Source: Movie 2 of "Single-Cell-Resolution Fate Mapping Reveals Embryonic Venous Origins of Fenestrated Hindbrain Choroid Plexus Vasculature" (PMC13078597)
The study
The authors follow individual endothelial cells, the cells lining blood vessels, in living zebrafish embryos to ask where the vessels of the hindbrain choroid plexus come from. They use photoconversion of single cells, time-lapse tracking, expression mapping, mutants and inhibitors.

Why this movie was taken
It is part of a comparison of cell behaviour in two neighbouring vessels at the midbrain-hindbrain boundary, the mesencephalic artery (MtA) and the middle cerebral vein (MCeV), which lies just caudal to it. This movie tracks five cells in the MtA; a companion movie tracks MCeV cells in the same embryo. The embryo is Tg(kdrl:EGFP), with no treatment described; endothelial cells carry EGFP, shown in white. The coloured circles are added by tracking software, one colour per cell. Single panel, dorsal view, confocal, 28.5°C. One image every 8 min from 34 to 48 hours post fertilization (about 14.5 h). No clock or scale bar is visible in the frames supplied.

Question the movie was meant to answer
How do individual endothelial cells of the MtA behave over this period, and how far and in which directions, if any, do they move?

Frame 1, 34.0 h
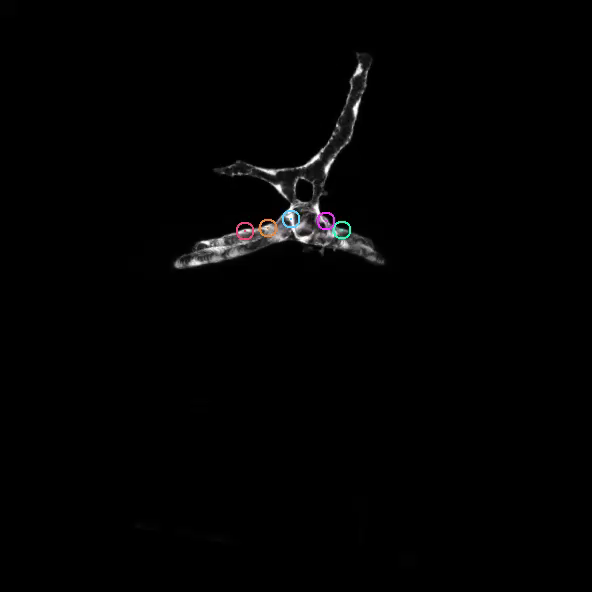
Endothelial cells at the dorsal midbrain-hindbrain boundary line two neighbouring vessels, the MtA and the MCeV just caudal to it, which approach the midline from each side of the head. These cells form the vessel wall, but in young vessels they are not fixed in place: in other zebrafish vessels they crawl along the wall, exchange neighbours, divide, or leave as sprouts, guided by signals such as VEGF and chemokines and by blood flow. The movie asks whether MtA cells travel, and which way, as one test of the MtA as a source of new vessels, including those of the hindbrain choroid plexus.

At 34 h the network is already connected and at least partly lumenized: in the rostral branches, kdrl:EGFP-positive walls flank a dark lumen, with thicker bright patches that are probably cell bodies. The MtA and MCeV lie so close that they merge in projection near the midline, where branches enclose small gaps. The five tracked cells sit along the MtA, three on one side of the midline and two on the other. Short, filopodia-like projections on the caudal edge near the midline suggest local sprouting, probably from the MCeV, while no clear vessel yet occupies the territory further caudal. Flow and movement cannot be judged from one frame.

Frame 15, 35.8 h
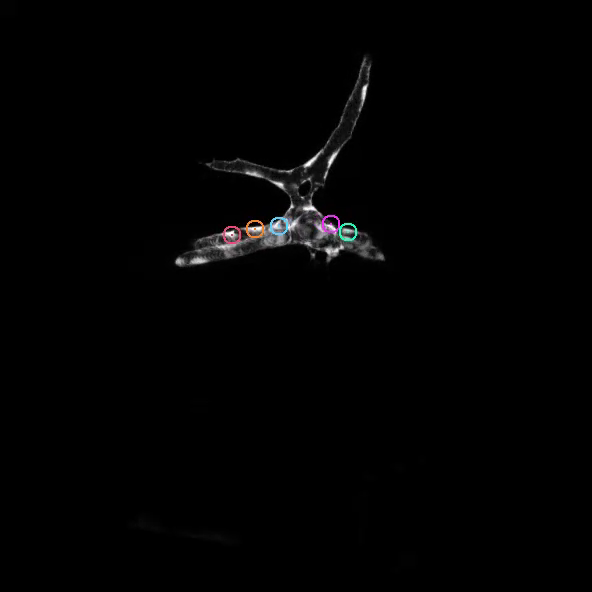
The tracked MtA cells are moving along the vessel wall away from the midline, on both sides. Opposite directions rule out simple embryo drift, and the surrounding branches hold their places. The three cells on one side shift by about half their mutual spacing, while the two on the other shift less. Their timing is staggered: in the trio the outer two set off early and the one nearest the midline leaves late, after about 35.4 h; in the pair the outer cell gains steadily from 34.6 h while its inner neighbour wavers. This favours crawling within the wall over uniform stretching. So does the companion movie of this embryo, where most tracked MCeV cells go the other way, toward the midline. Arterial endothelial cells elsewhere often migrate against flow; that is possible here, but flow direction is not visible.

No tracked cell leaves the MtA. On the caudal edge near the midline, the earlier short projections have become thicker, caudally pointing sprouts. An MCeV cell tracked in the companion movie now lies at their base, so they probably arise from the MCeV. The avascular opening just rostral to the junction shrinks to about a third of its area, suggesting that the endothelial loop around it is remodelling.

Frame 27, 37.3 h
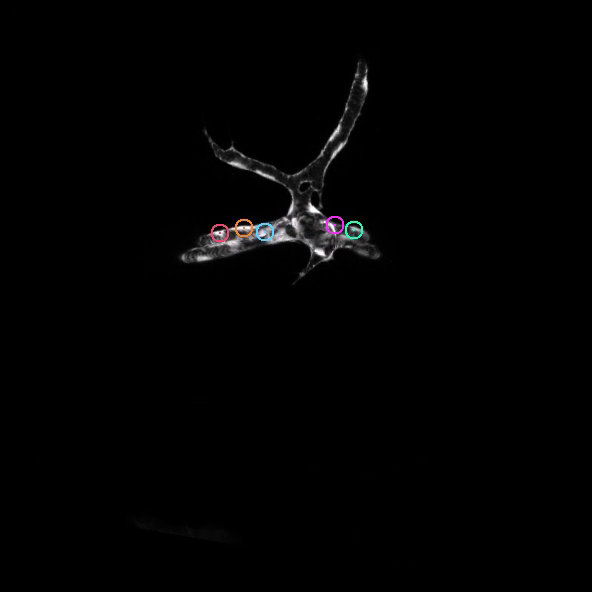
The MtA cells keep moving laterally along the wall, but each at its own pace, which strengthens the case for individual crawling over vessel stretching. On the three-cell side, the two outer cells advance fairly steadily, while the one nearest the midline lingers until about 36.8 h and then slides outward quickly. A dark space, either lumen or a gap between vessels, appears between it and the junction. On the other side, the outer cell advances slowly and then stalls. Its inner neighbour wavers with little net gain, but its marker overlaps a bright body that the companion movie follows as an MCeV cell, so this track is less certain. None enters a sprout.

The caudal sprouts at the midline behave differently. They briefly enclose a small loop, merge into a broad front by 36.6 h, then extend one long, thin process obliquely into avascular territory, as a tip cell would. The bright cell body at their base is tracked in the companion movie as an MCeV cell, which supports the MCeV as the source. Rostrally, another sprout grows back from a branch nearly to the junction, outlining a second small gap beside the still shrinking opening, perhaps towards forming a new connection.

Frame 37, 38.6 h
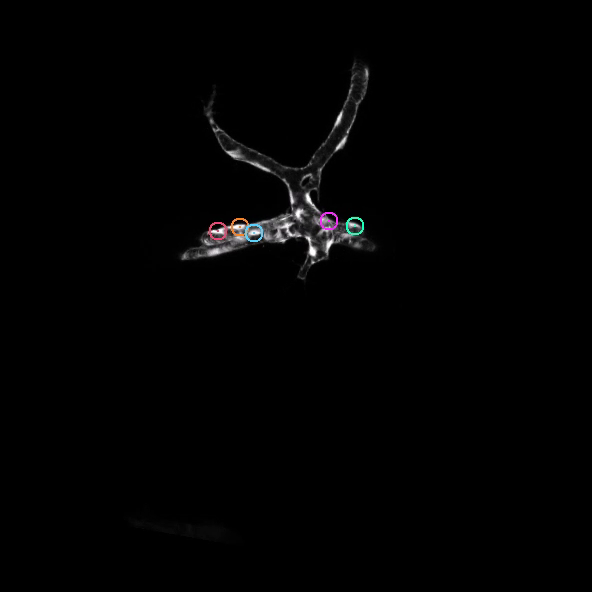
The MtA cells no longer move outward in step, so their migration now looks individual. On the three-cell side, the cell nearest the midline keeps crawling laterally until about 38.2 h, then slows, having closed much of the gap to its middle neighbour; the outer two barely advance. On the other side the outer cell stays put while the marker of its inner neighbour steps back toward the midline between 37.8 and 38.0 h. That step is doubtful as a true reversal: the marker leaves a bright oblique body, which the companion movie follows as an MCeV cell, for a broader signal on the rostral wall. It was probably recentred between overlapping cells. The trio's unequal steps still cannot be explained by uniform vessel stretching.

Behind the lateral-moving cells, the dark space by the junction gives way to small EGFP-lined compartments, probably reflecting local wall rearrangement.

The caudal sprout thickens and looks partly hollow, perhaps early lumen formation, then pulls back its thin tip after 38.4 h. The rostral sprout lengthens toward the junction, but a completed connection is not evident. One rostral branch extends further at its distal end.

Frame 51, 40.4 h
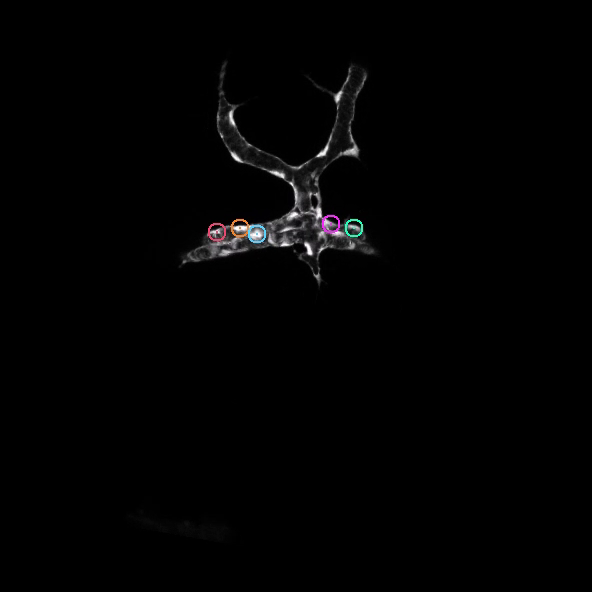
The MtA cells have largely stopped migrating: all five keep nearly the same places for almost two hours, apart from a slight slip back toward the midline by the innermost cell of the trio and a small outward shift by its counterpart across the midline. These steps are close to tracking error. The earlier outward movement was therefore a limited phase, and none of the five has left the wall to sprout.

Neighbouring endothelium stays active, so the pause is not a general arrest. In the rostral trunk, the small avascular opening closes by about 39.5 h, probably as its walls meet and the lumens merge. The strand beside it now appears to reach the junction, enclosing a narrow gap. From about 39.7 h a bright cell body leaves the vessel beside the pair's inner cell and starts up this strand; the companion movie follows it as an MCeV cell. The strand thus looks like a real connection that cells can travel along. Both rostral branches put out new side sprouts, one sending a thin process toward the midline.

The caudal sprout, having retracted, re-extends from about 39.5 h with a thin tip on a new heading, as a tip cell sampling its surroundings would.

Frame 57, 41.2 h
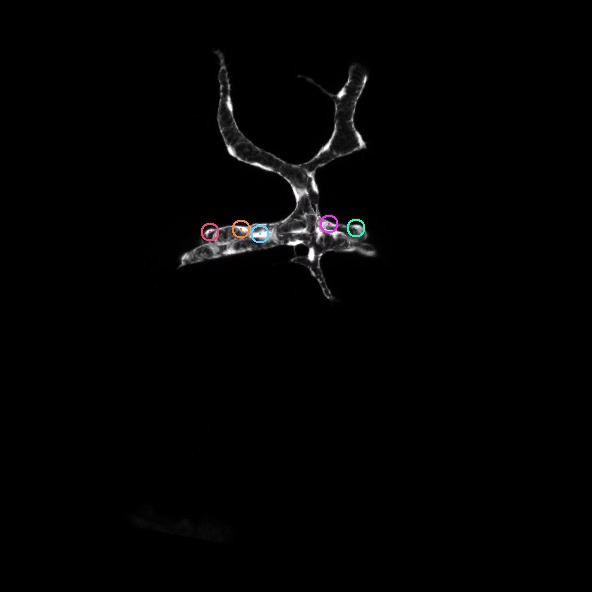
The MtA cells have begun to move again, but only slightly and not together. The outermost cell of the trio holds its place until about 40.9 h, then slides laterally along the wall. Its middle neighbour stays put and the innermost drifts a little toward the midline. Across the midline, the pair also spreads slightly, by steps close to tracking error. All five remain in the MtA, so this is local respacing, not departure.

In the rostral trunk, the EGFP-bright cell body on the strand travels from near the junction most of the way to the fork. The companion movie identifies it as an MCeV cell, so the MCeV, not these MtA cells, is supplying this movement. Dark, EGFP-bounded spaces follow behind, either a forming lumen or persisting gaps, so whether the new connection is open remains unclear.

Sprouts are being selected: one rostral branch loses its midline-directed process by about 40.8 h while its distal tip lengthens, and the opposite branch keeps its thin process. The caudal sprout advances obliquely and puts out a side process near its base, exploring a second direction.

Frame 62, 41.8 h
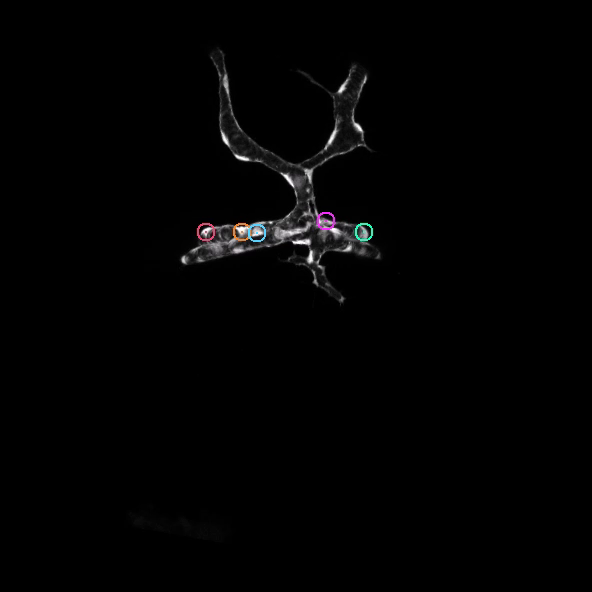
The MtA cells are respacing within the wall, each independently. Across the midline, the outer cell of the pair takes the largest step, moving laterally, mostly after 41.7 h. Part of this may be passive, because the neighbouring vessel end shifts outward too. Its partner wavers outward, then slips toward the midline, so the pair spreads apart. In the trio, the outermost cell moves slightly outward, the middle cell holds still, and the innermost reverses its earlier drift around 41.5 h, closing on the middle one. None enters a sprout.

In the rostral trunk, the strand is being absorbed: the space beside it closes progressively from the fork, leaving a short slit near the junction. The vessels probably fuse as their walls meet, although overlap could mimic this. The slit looks more like a remaining gap than a forming lumen.

Elsewhere, one rostral branch grows a lateral filopodium-like process while keeping its midline-directed one. The caudal sprout thickens, its tip advances obliquely, and its basal side process lengthens.

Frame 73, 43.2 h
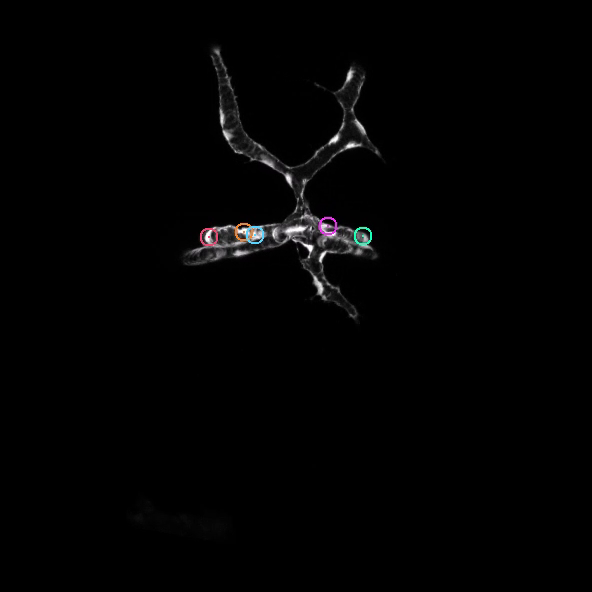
The rostral trunk is narrowing to less than half its width, probably because its endothelium is being redistributed. The slit beside the strand is largely lost by about 42.7 h, then the remaining channel thins sharply above the junction. Before this, bright cell bodies leave the fork in both directions: the one that climbed the strand, an MCeV cell in the companion movie, enters one branch from 42.1 h, and another slides into the opposite branch. In other vessels, cells migrating out of a segment drive its regression (PMC4401640), but lost pressure or contraction could also narrow the trunk, and the connection persists. The earlier fusion reading remains possible, but narrowing now dominates.

The MtA cells stay in the wall with little net movement. The trio's innermost cell moves laterally toward its neighbour, mainly after 42.5 h; the opposite pair draws closer as that vessel end shifts inward, so part may be passive.

The caudal sprout keeps advancing. A bright cell body moves from its base into the stalk behind the tip, and two more gather at the base; the companion movie tracks all three from the MCeV. The basal side process retracts, leaving a thin strand toward the parent vessels. One rostral branch shortens its midline-directed process while its lateral one extends.

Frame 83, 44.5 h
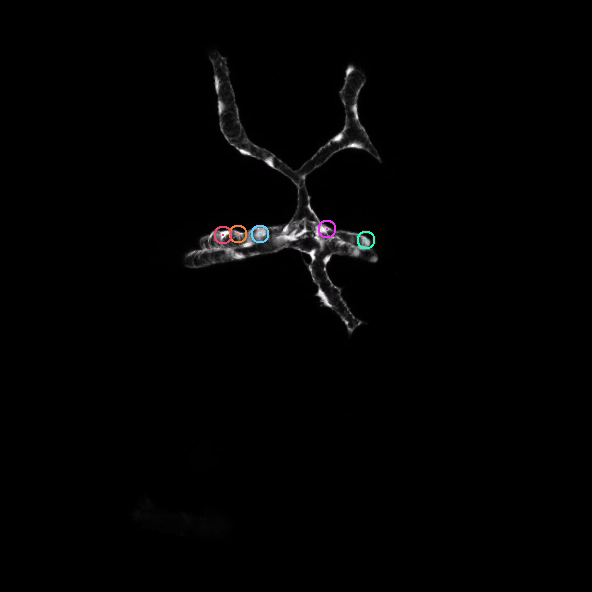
The trio's outermost MtA cell, until now the one that led the outward movement, turns back. It drifts toward the midline from about 43.6 h and takes its largest step after 44.3 h, until it almost touches its middle neighbour, which shifts slightly outward. The vessel end stays put, so this is probably crawling within the wall. The rounded cell seen beforehand leaves division or a marker switch possible. The innermost cell slips medially and the opposite pair barely moves, so the respacing remains local and without shared direction.

The rostral trunk now argues against simple pruning. Its constriction travels from the junction to the fork while the segment behind it opens into a dark, funnel-shaped space, probably a lumen expanding from the junction as wall cells rearrange.

The caudal sprout becomes smoother and more tube-like, with two EGFP-bounded walls around a dark core. The bright cell body moves further along the stalk, and the tip advances and splays. At the base, the thin strand still spans a small open gap between sprout and parent vessel. One rostral branch loses its midline-directed process.

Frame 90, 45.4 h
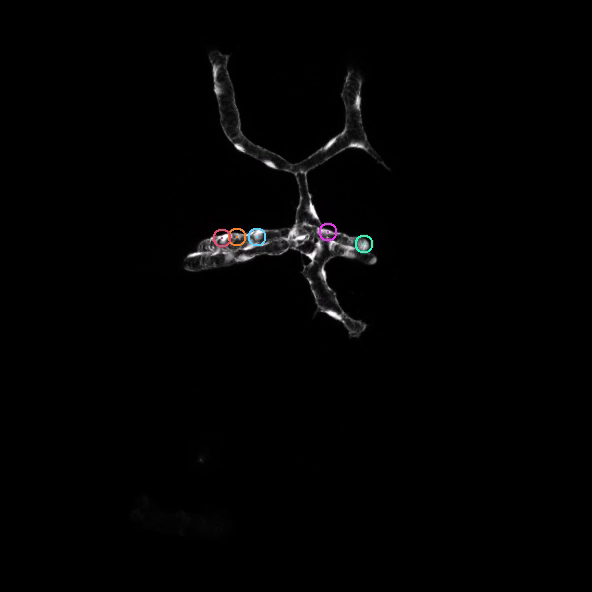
The MtA cells make almost no headway along the wall. All five shift slightly caudally together while the rostral fork moves the other way, lengthening the trunk, so tissue growth or drift explains this better than crawling. The trio's outermost cell keeps its new place beside its neighbour, so its turn back was not a passing wobble.

The other endothelium keeps rearranging. From about 44.8 h an EGFP-bright cell body moves from beside the innermost cell of the opposite pair onto the trunk wall. That MtA cell's marker stays behind, and the companion movie follows the leaving body as an MCeV cell, so a neighbour moved rather than the tracked MtA cell. The trunk's paired walls now reach the fork, consistent with a continuing lumen.

The caudal sprout widens around its dark core, and its leading cell body slides further toward a tip that broadens but gains little length. A second MCeV cell body slips from the base into the sprout wall, so the tube is lengthening its supply of cells as it widens. The strand beside the base becomes beaded but still spans the gap. The lateral rostral process lengthens.

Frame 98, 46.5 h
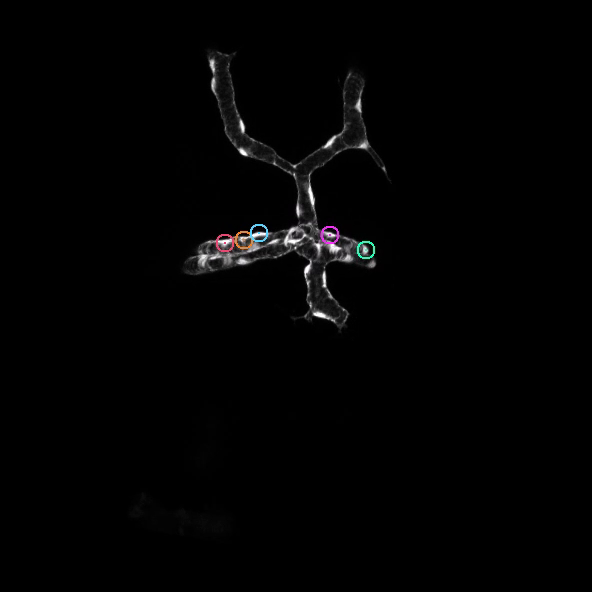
The trio's middle MtA cell, quiet for hours, now moves toward the midline, mostly after 45.9 h. It leaves its outer neighbour and closes on the innermost cell, which changes at about 45.5 h from a rounded form to a thin crescent on the rostral wall, by flattening or by turning around the vessel. This is probably local respacing within the wall. The outermost cell on each side shifts caudally with its vessel end, so that part looks passive. None leaves the MtA.

The rostral constriction now lies in one branch beside the fork, while the trunk widens by about half into a more even tube. Two bright cell bodies now line opposite trunk walls, one newly arrived; the companion movie traces both from the MCeV, one from each side. In the narrowing branch, bright bodies move away from the fork. Endothelial redistribution, not trunk pruning, may therefore set calibre, although changing pressure could contribute.

The caudal sprout shortens and broadens, its obliquely directed tip pulling back while the process on the opposite side lengthens, probably tip repolarization. The basal gap closes by 45.9 h with its strand still attached, and an MCeV cell body then lies there, so the strand was probably absorbed into the wall rather than pruned.

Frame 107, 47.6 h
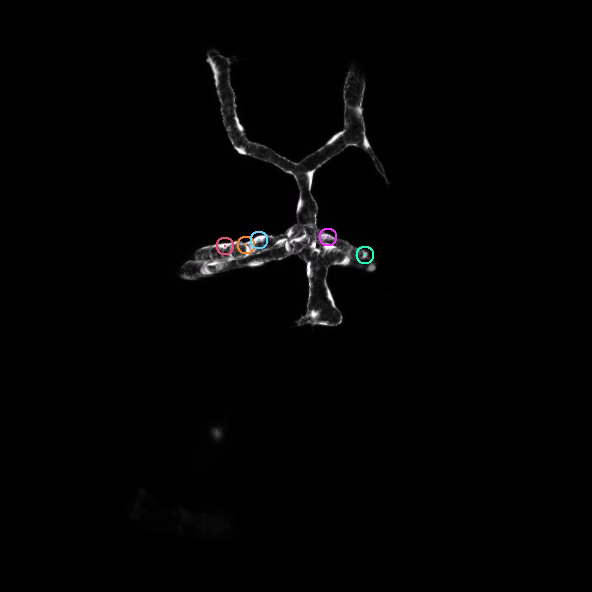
The five MtA cells end this interval still in the vessel wall, with almost no net travel along it. All shift caudally, as do the junction and the neighbouring vessel end, so tissue growth or drift explains most of the movement. The exception is the trio's middle cell: between 46.8 and 47.1 h its marker drops from the rostral wall onto an EGFP-bright band crossing the vessel. The cell probably moved around the circumference, although a tracking reassignment is possible.

The rostral endothelium is still adjusting calibre. A bright thickening, probably a cell body, moves along the trunk wall to the fork; the trunk narrows there and bulges nearer the junction, while the formerly constricted branch opens. Narrowing therefore shifts between segments, against permanent pruning.

The caudal sprout straightens without lengthening. Its oblique tip rounds off, and a bright cell body shifts to the opposite corner, where the long process gives way to short filopodia, supporting tip repolarization. Far caudally, a faint, isolated EGFP spot brightens after 46.8 h, possibly an endothelial cell or vessel entering the imaged volume.

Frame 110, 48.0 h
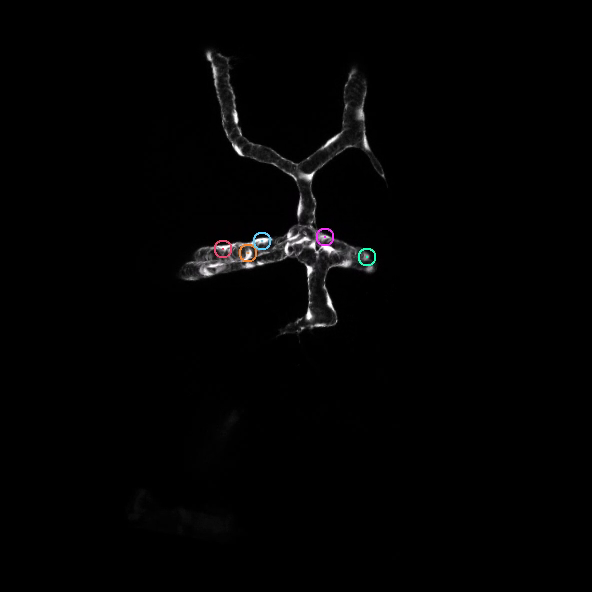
The MtA cells finish the movie within the vessel wall, still adjusting places locally. The trio's middle cell moves further caudally across the vessel, mostly after 47.9 h, with a bright crescent centred under its marker. This supports the circumferential movement suggested earlier, although part of the step may be marker recentring. The other four shift only slightly and without shared direction. Over 14 h these cells made one main lateral advance, a smaller later step by the outermost cell on each side, then respaced, and none was seen leaving as a sprout. By contrast, the companion movie ends with three of ten tracked MCeV cells in the caudal sprout and three in the rostral vessels. The MCeV clearly supplies both; five MtA cells cannot exclude a small MtA share.

The rostral thickening moves off the trunk wall into the fork as the bulge below evens out, again linking calibre to cell redistribution.

The caudal sprout re-extends a long, filopodia-bearing process from the corner holding the bright cell body, while the opposite corner draws in, further supporting tip repolarization. The isolated caudal spot fades to a dim streak after 47.7 h, so it was not a stably visible new vessel.

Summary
Endothelial cells line these vessels but remain mobile, rearranging the wall while neighbouring cells build sprouts. From 34 h, MtA cells moved laterally on both sides of the midline at individual paces, mostly before about 38.5 h. After a pause to 40.4 h, the outermost cell on each side advanced again by about 42 h. Later changes were local: the trio's outermost cell turned back around 44 h, and its middle cell probably moved around the vessel circumference from about 47 h. No tracked cell left as a sprout.

The surrounding endothelium was more active, and the companion movie of the same embryo shows that much of it came from the MCeV. A small avascular opening in the rostral trunk closed by 39.5 h. An MCeV cell then climbed to the fork and into a branch, the trunk narrowed by 43.2 h, and it widened again as two more MCeV cells entered from 44.8 h. Near the midline, a caudal sprout retracted, regrew from 39.5 h, and became tube-like by 44.5 h as MCeV cells moved into it. The gap at its base closed by 45.9 h, and its tip was growing in a new direction by 48 h. Its place and timing fit the dorsal longitudinal vein, which begins sprouting before 46 h in other embryos (PMC7840183).

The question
The movie largely answers this for five cells. Between 34.0 and 48.0 h, four of five cells gained lateral distance, roughly one initial spacing between neighbours; the innermost cell of the pair had almost no net lateral movement. The 34.0 and 38.6 h frames show the main advance, 41.8 h the later step by the outermost cells, and 45.4 h the trio's reversal. By 48.0 h all five are also further caudal, but the junction appears to move that way too, so growth or drift probably explains much of this. None joins the caudal sprout. In the companion movie most MCeV cells move toward the midline, and six of ten end in the caudal sprout or rostral vessels. The missing scale, projected depth, few cells and possible tracking switches, especially for the pair's inner cell where MtA and MCeV overlap, prevent absolute speeds or population-wide conclusions.

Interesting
First, cells in the two adjacent vessels move in opposite directions: MtA cells laterally, MCeV cells toward the midline. Both may be migrating against flow, or following a local chemokine; the movement is clear, the cause unknown. Imaging blood cells, stopping flow, and mosaic loss of chemokine receptors would test this.

Second, rostral narrowing changes position while cell bodies leave the fork and MCeV cells enter the trunk. Endothelial redistribution may set vessel calibre without pruning; I am moderately confident of the association, not causation. Nuclear and junction reporters with a lumen dye would separate cell movement from contraction or pressure changes.

Third, the caudal sprout's tip swaps sides: the oblique process at 45.4 h is gone by 48.0 h, when a process extends from the opposite corner. The companion track follows one MCeV cell body across to that corner, which favours repolarization of a leading cell over tip-cell exchange, although whose membrane forms each process is not visible. Photoconverting that single cell and its neighbours would settle this, and local VEGF or chemokine perturbation would test guidance.

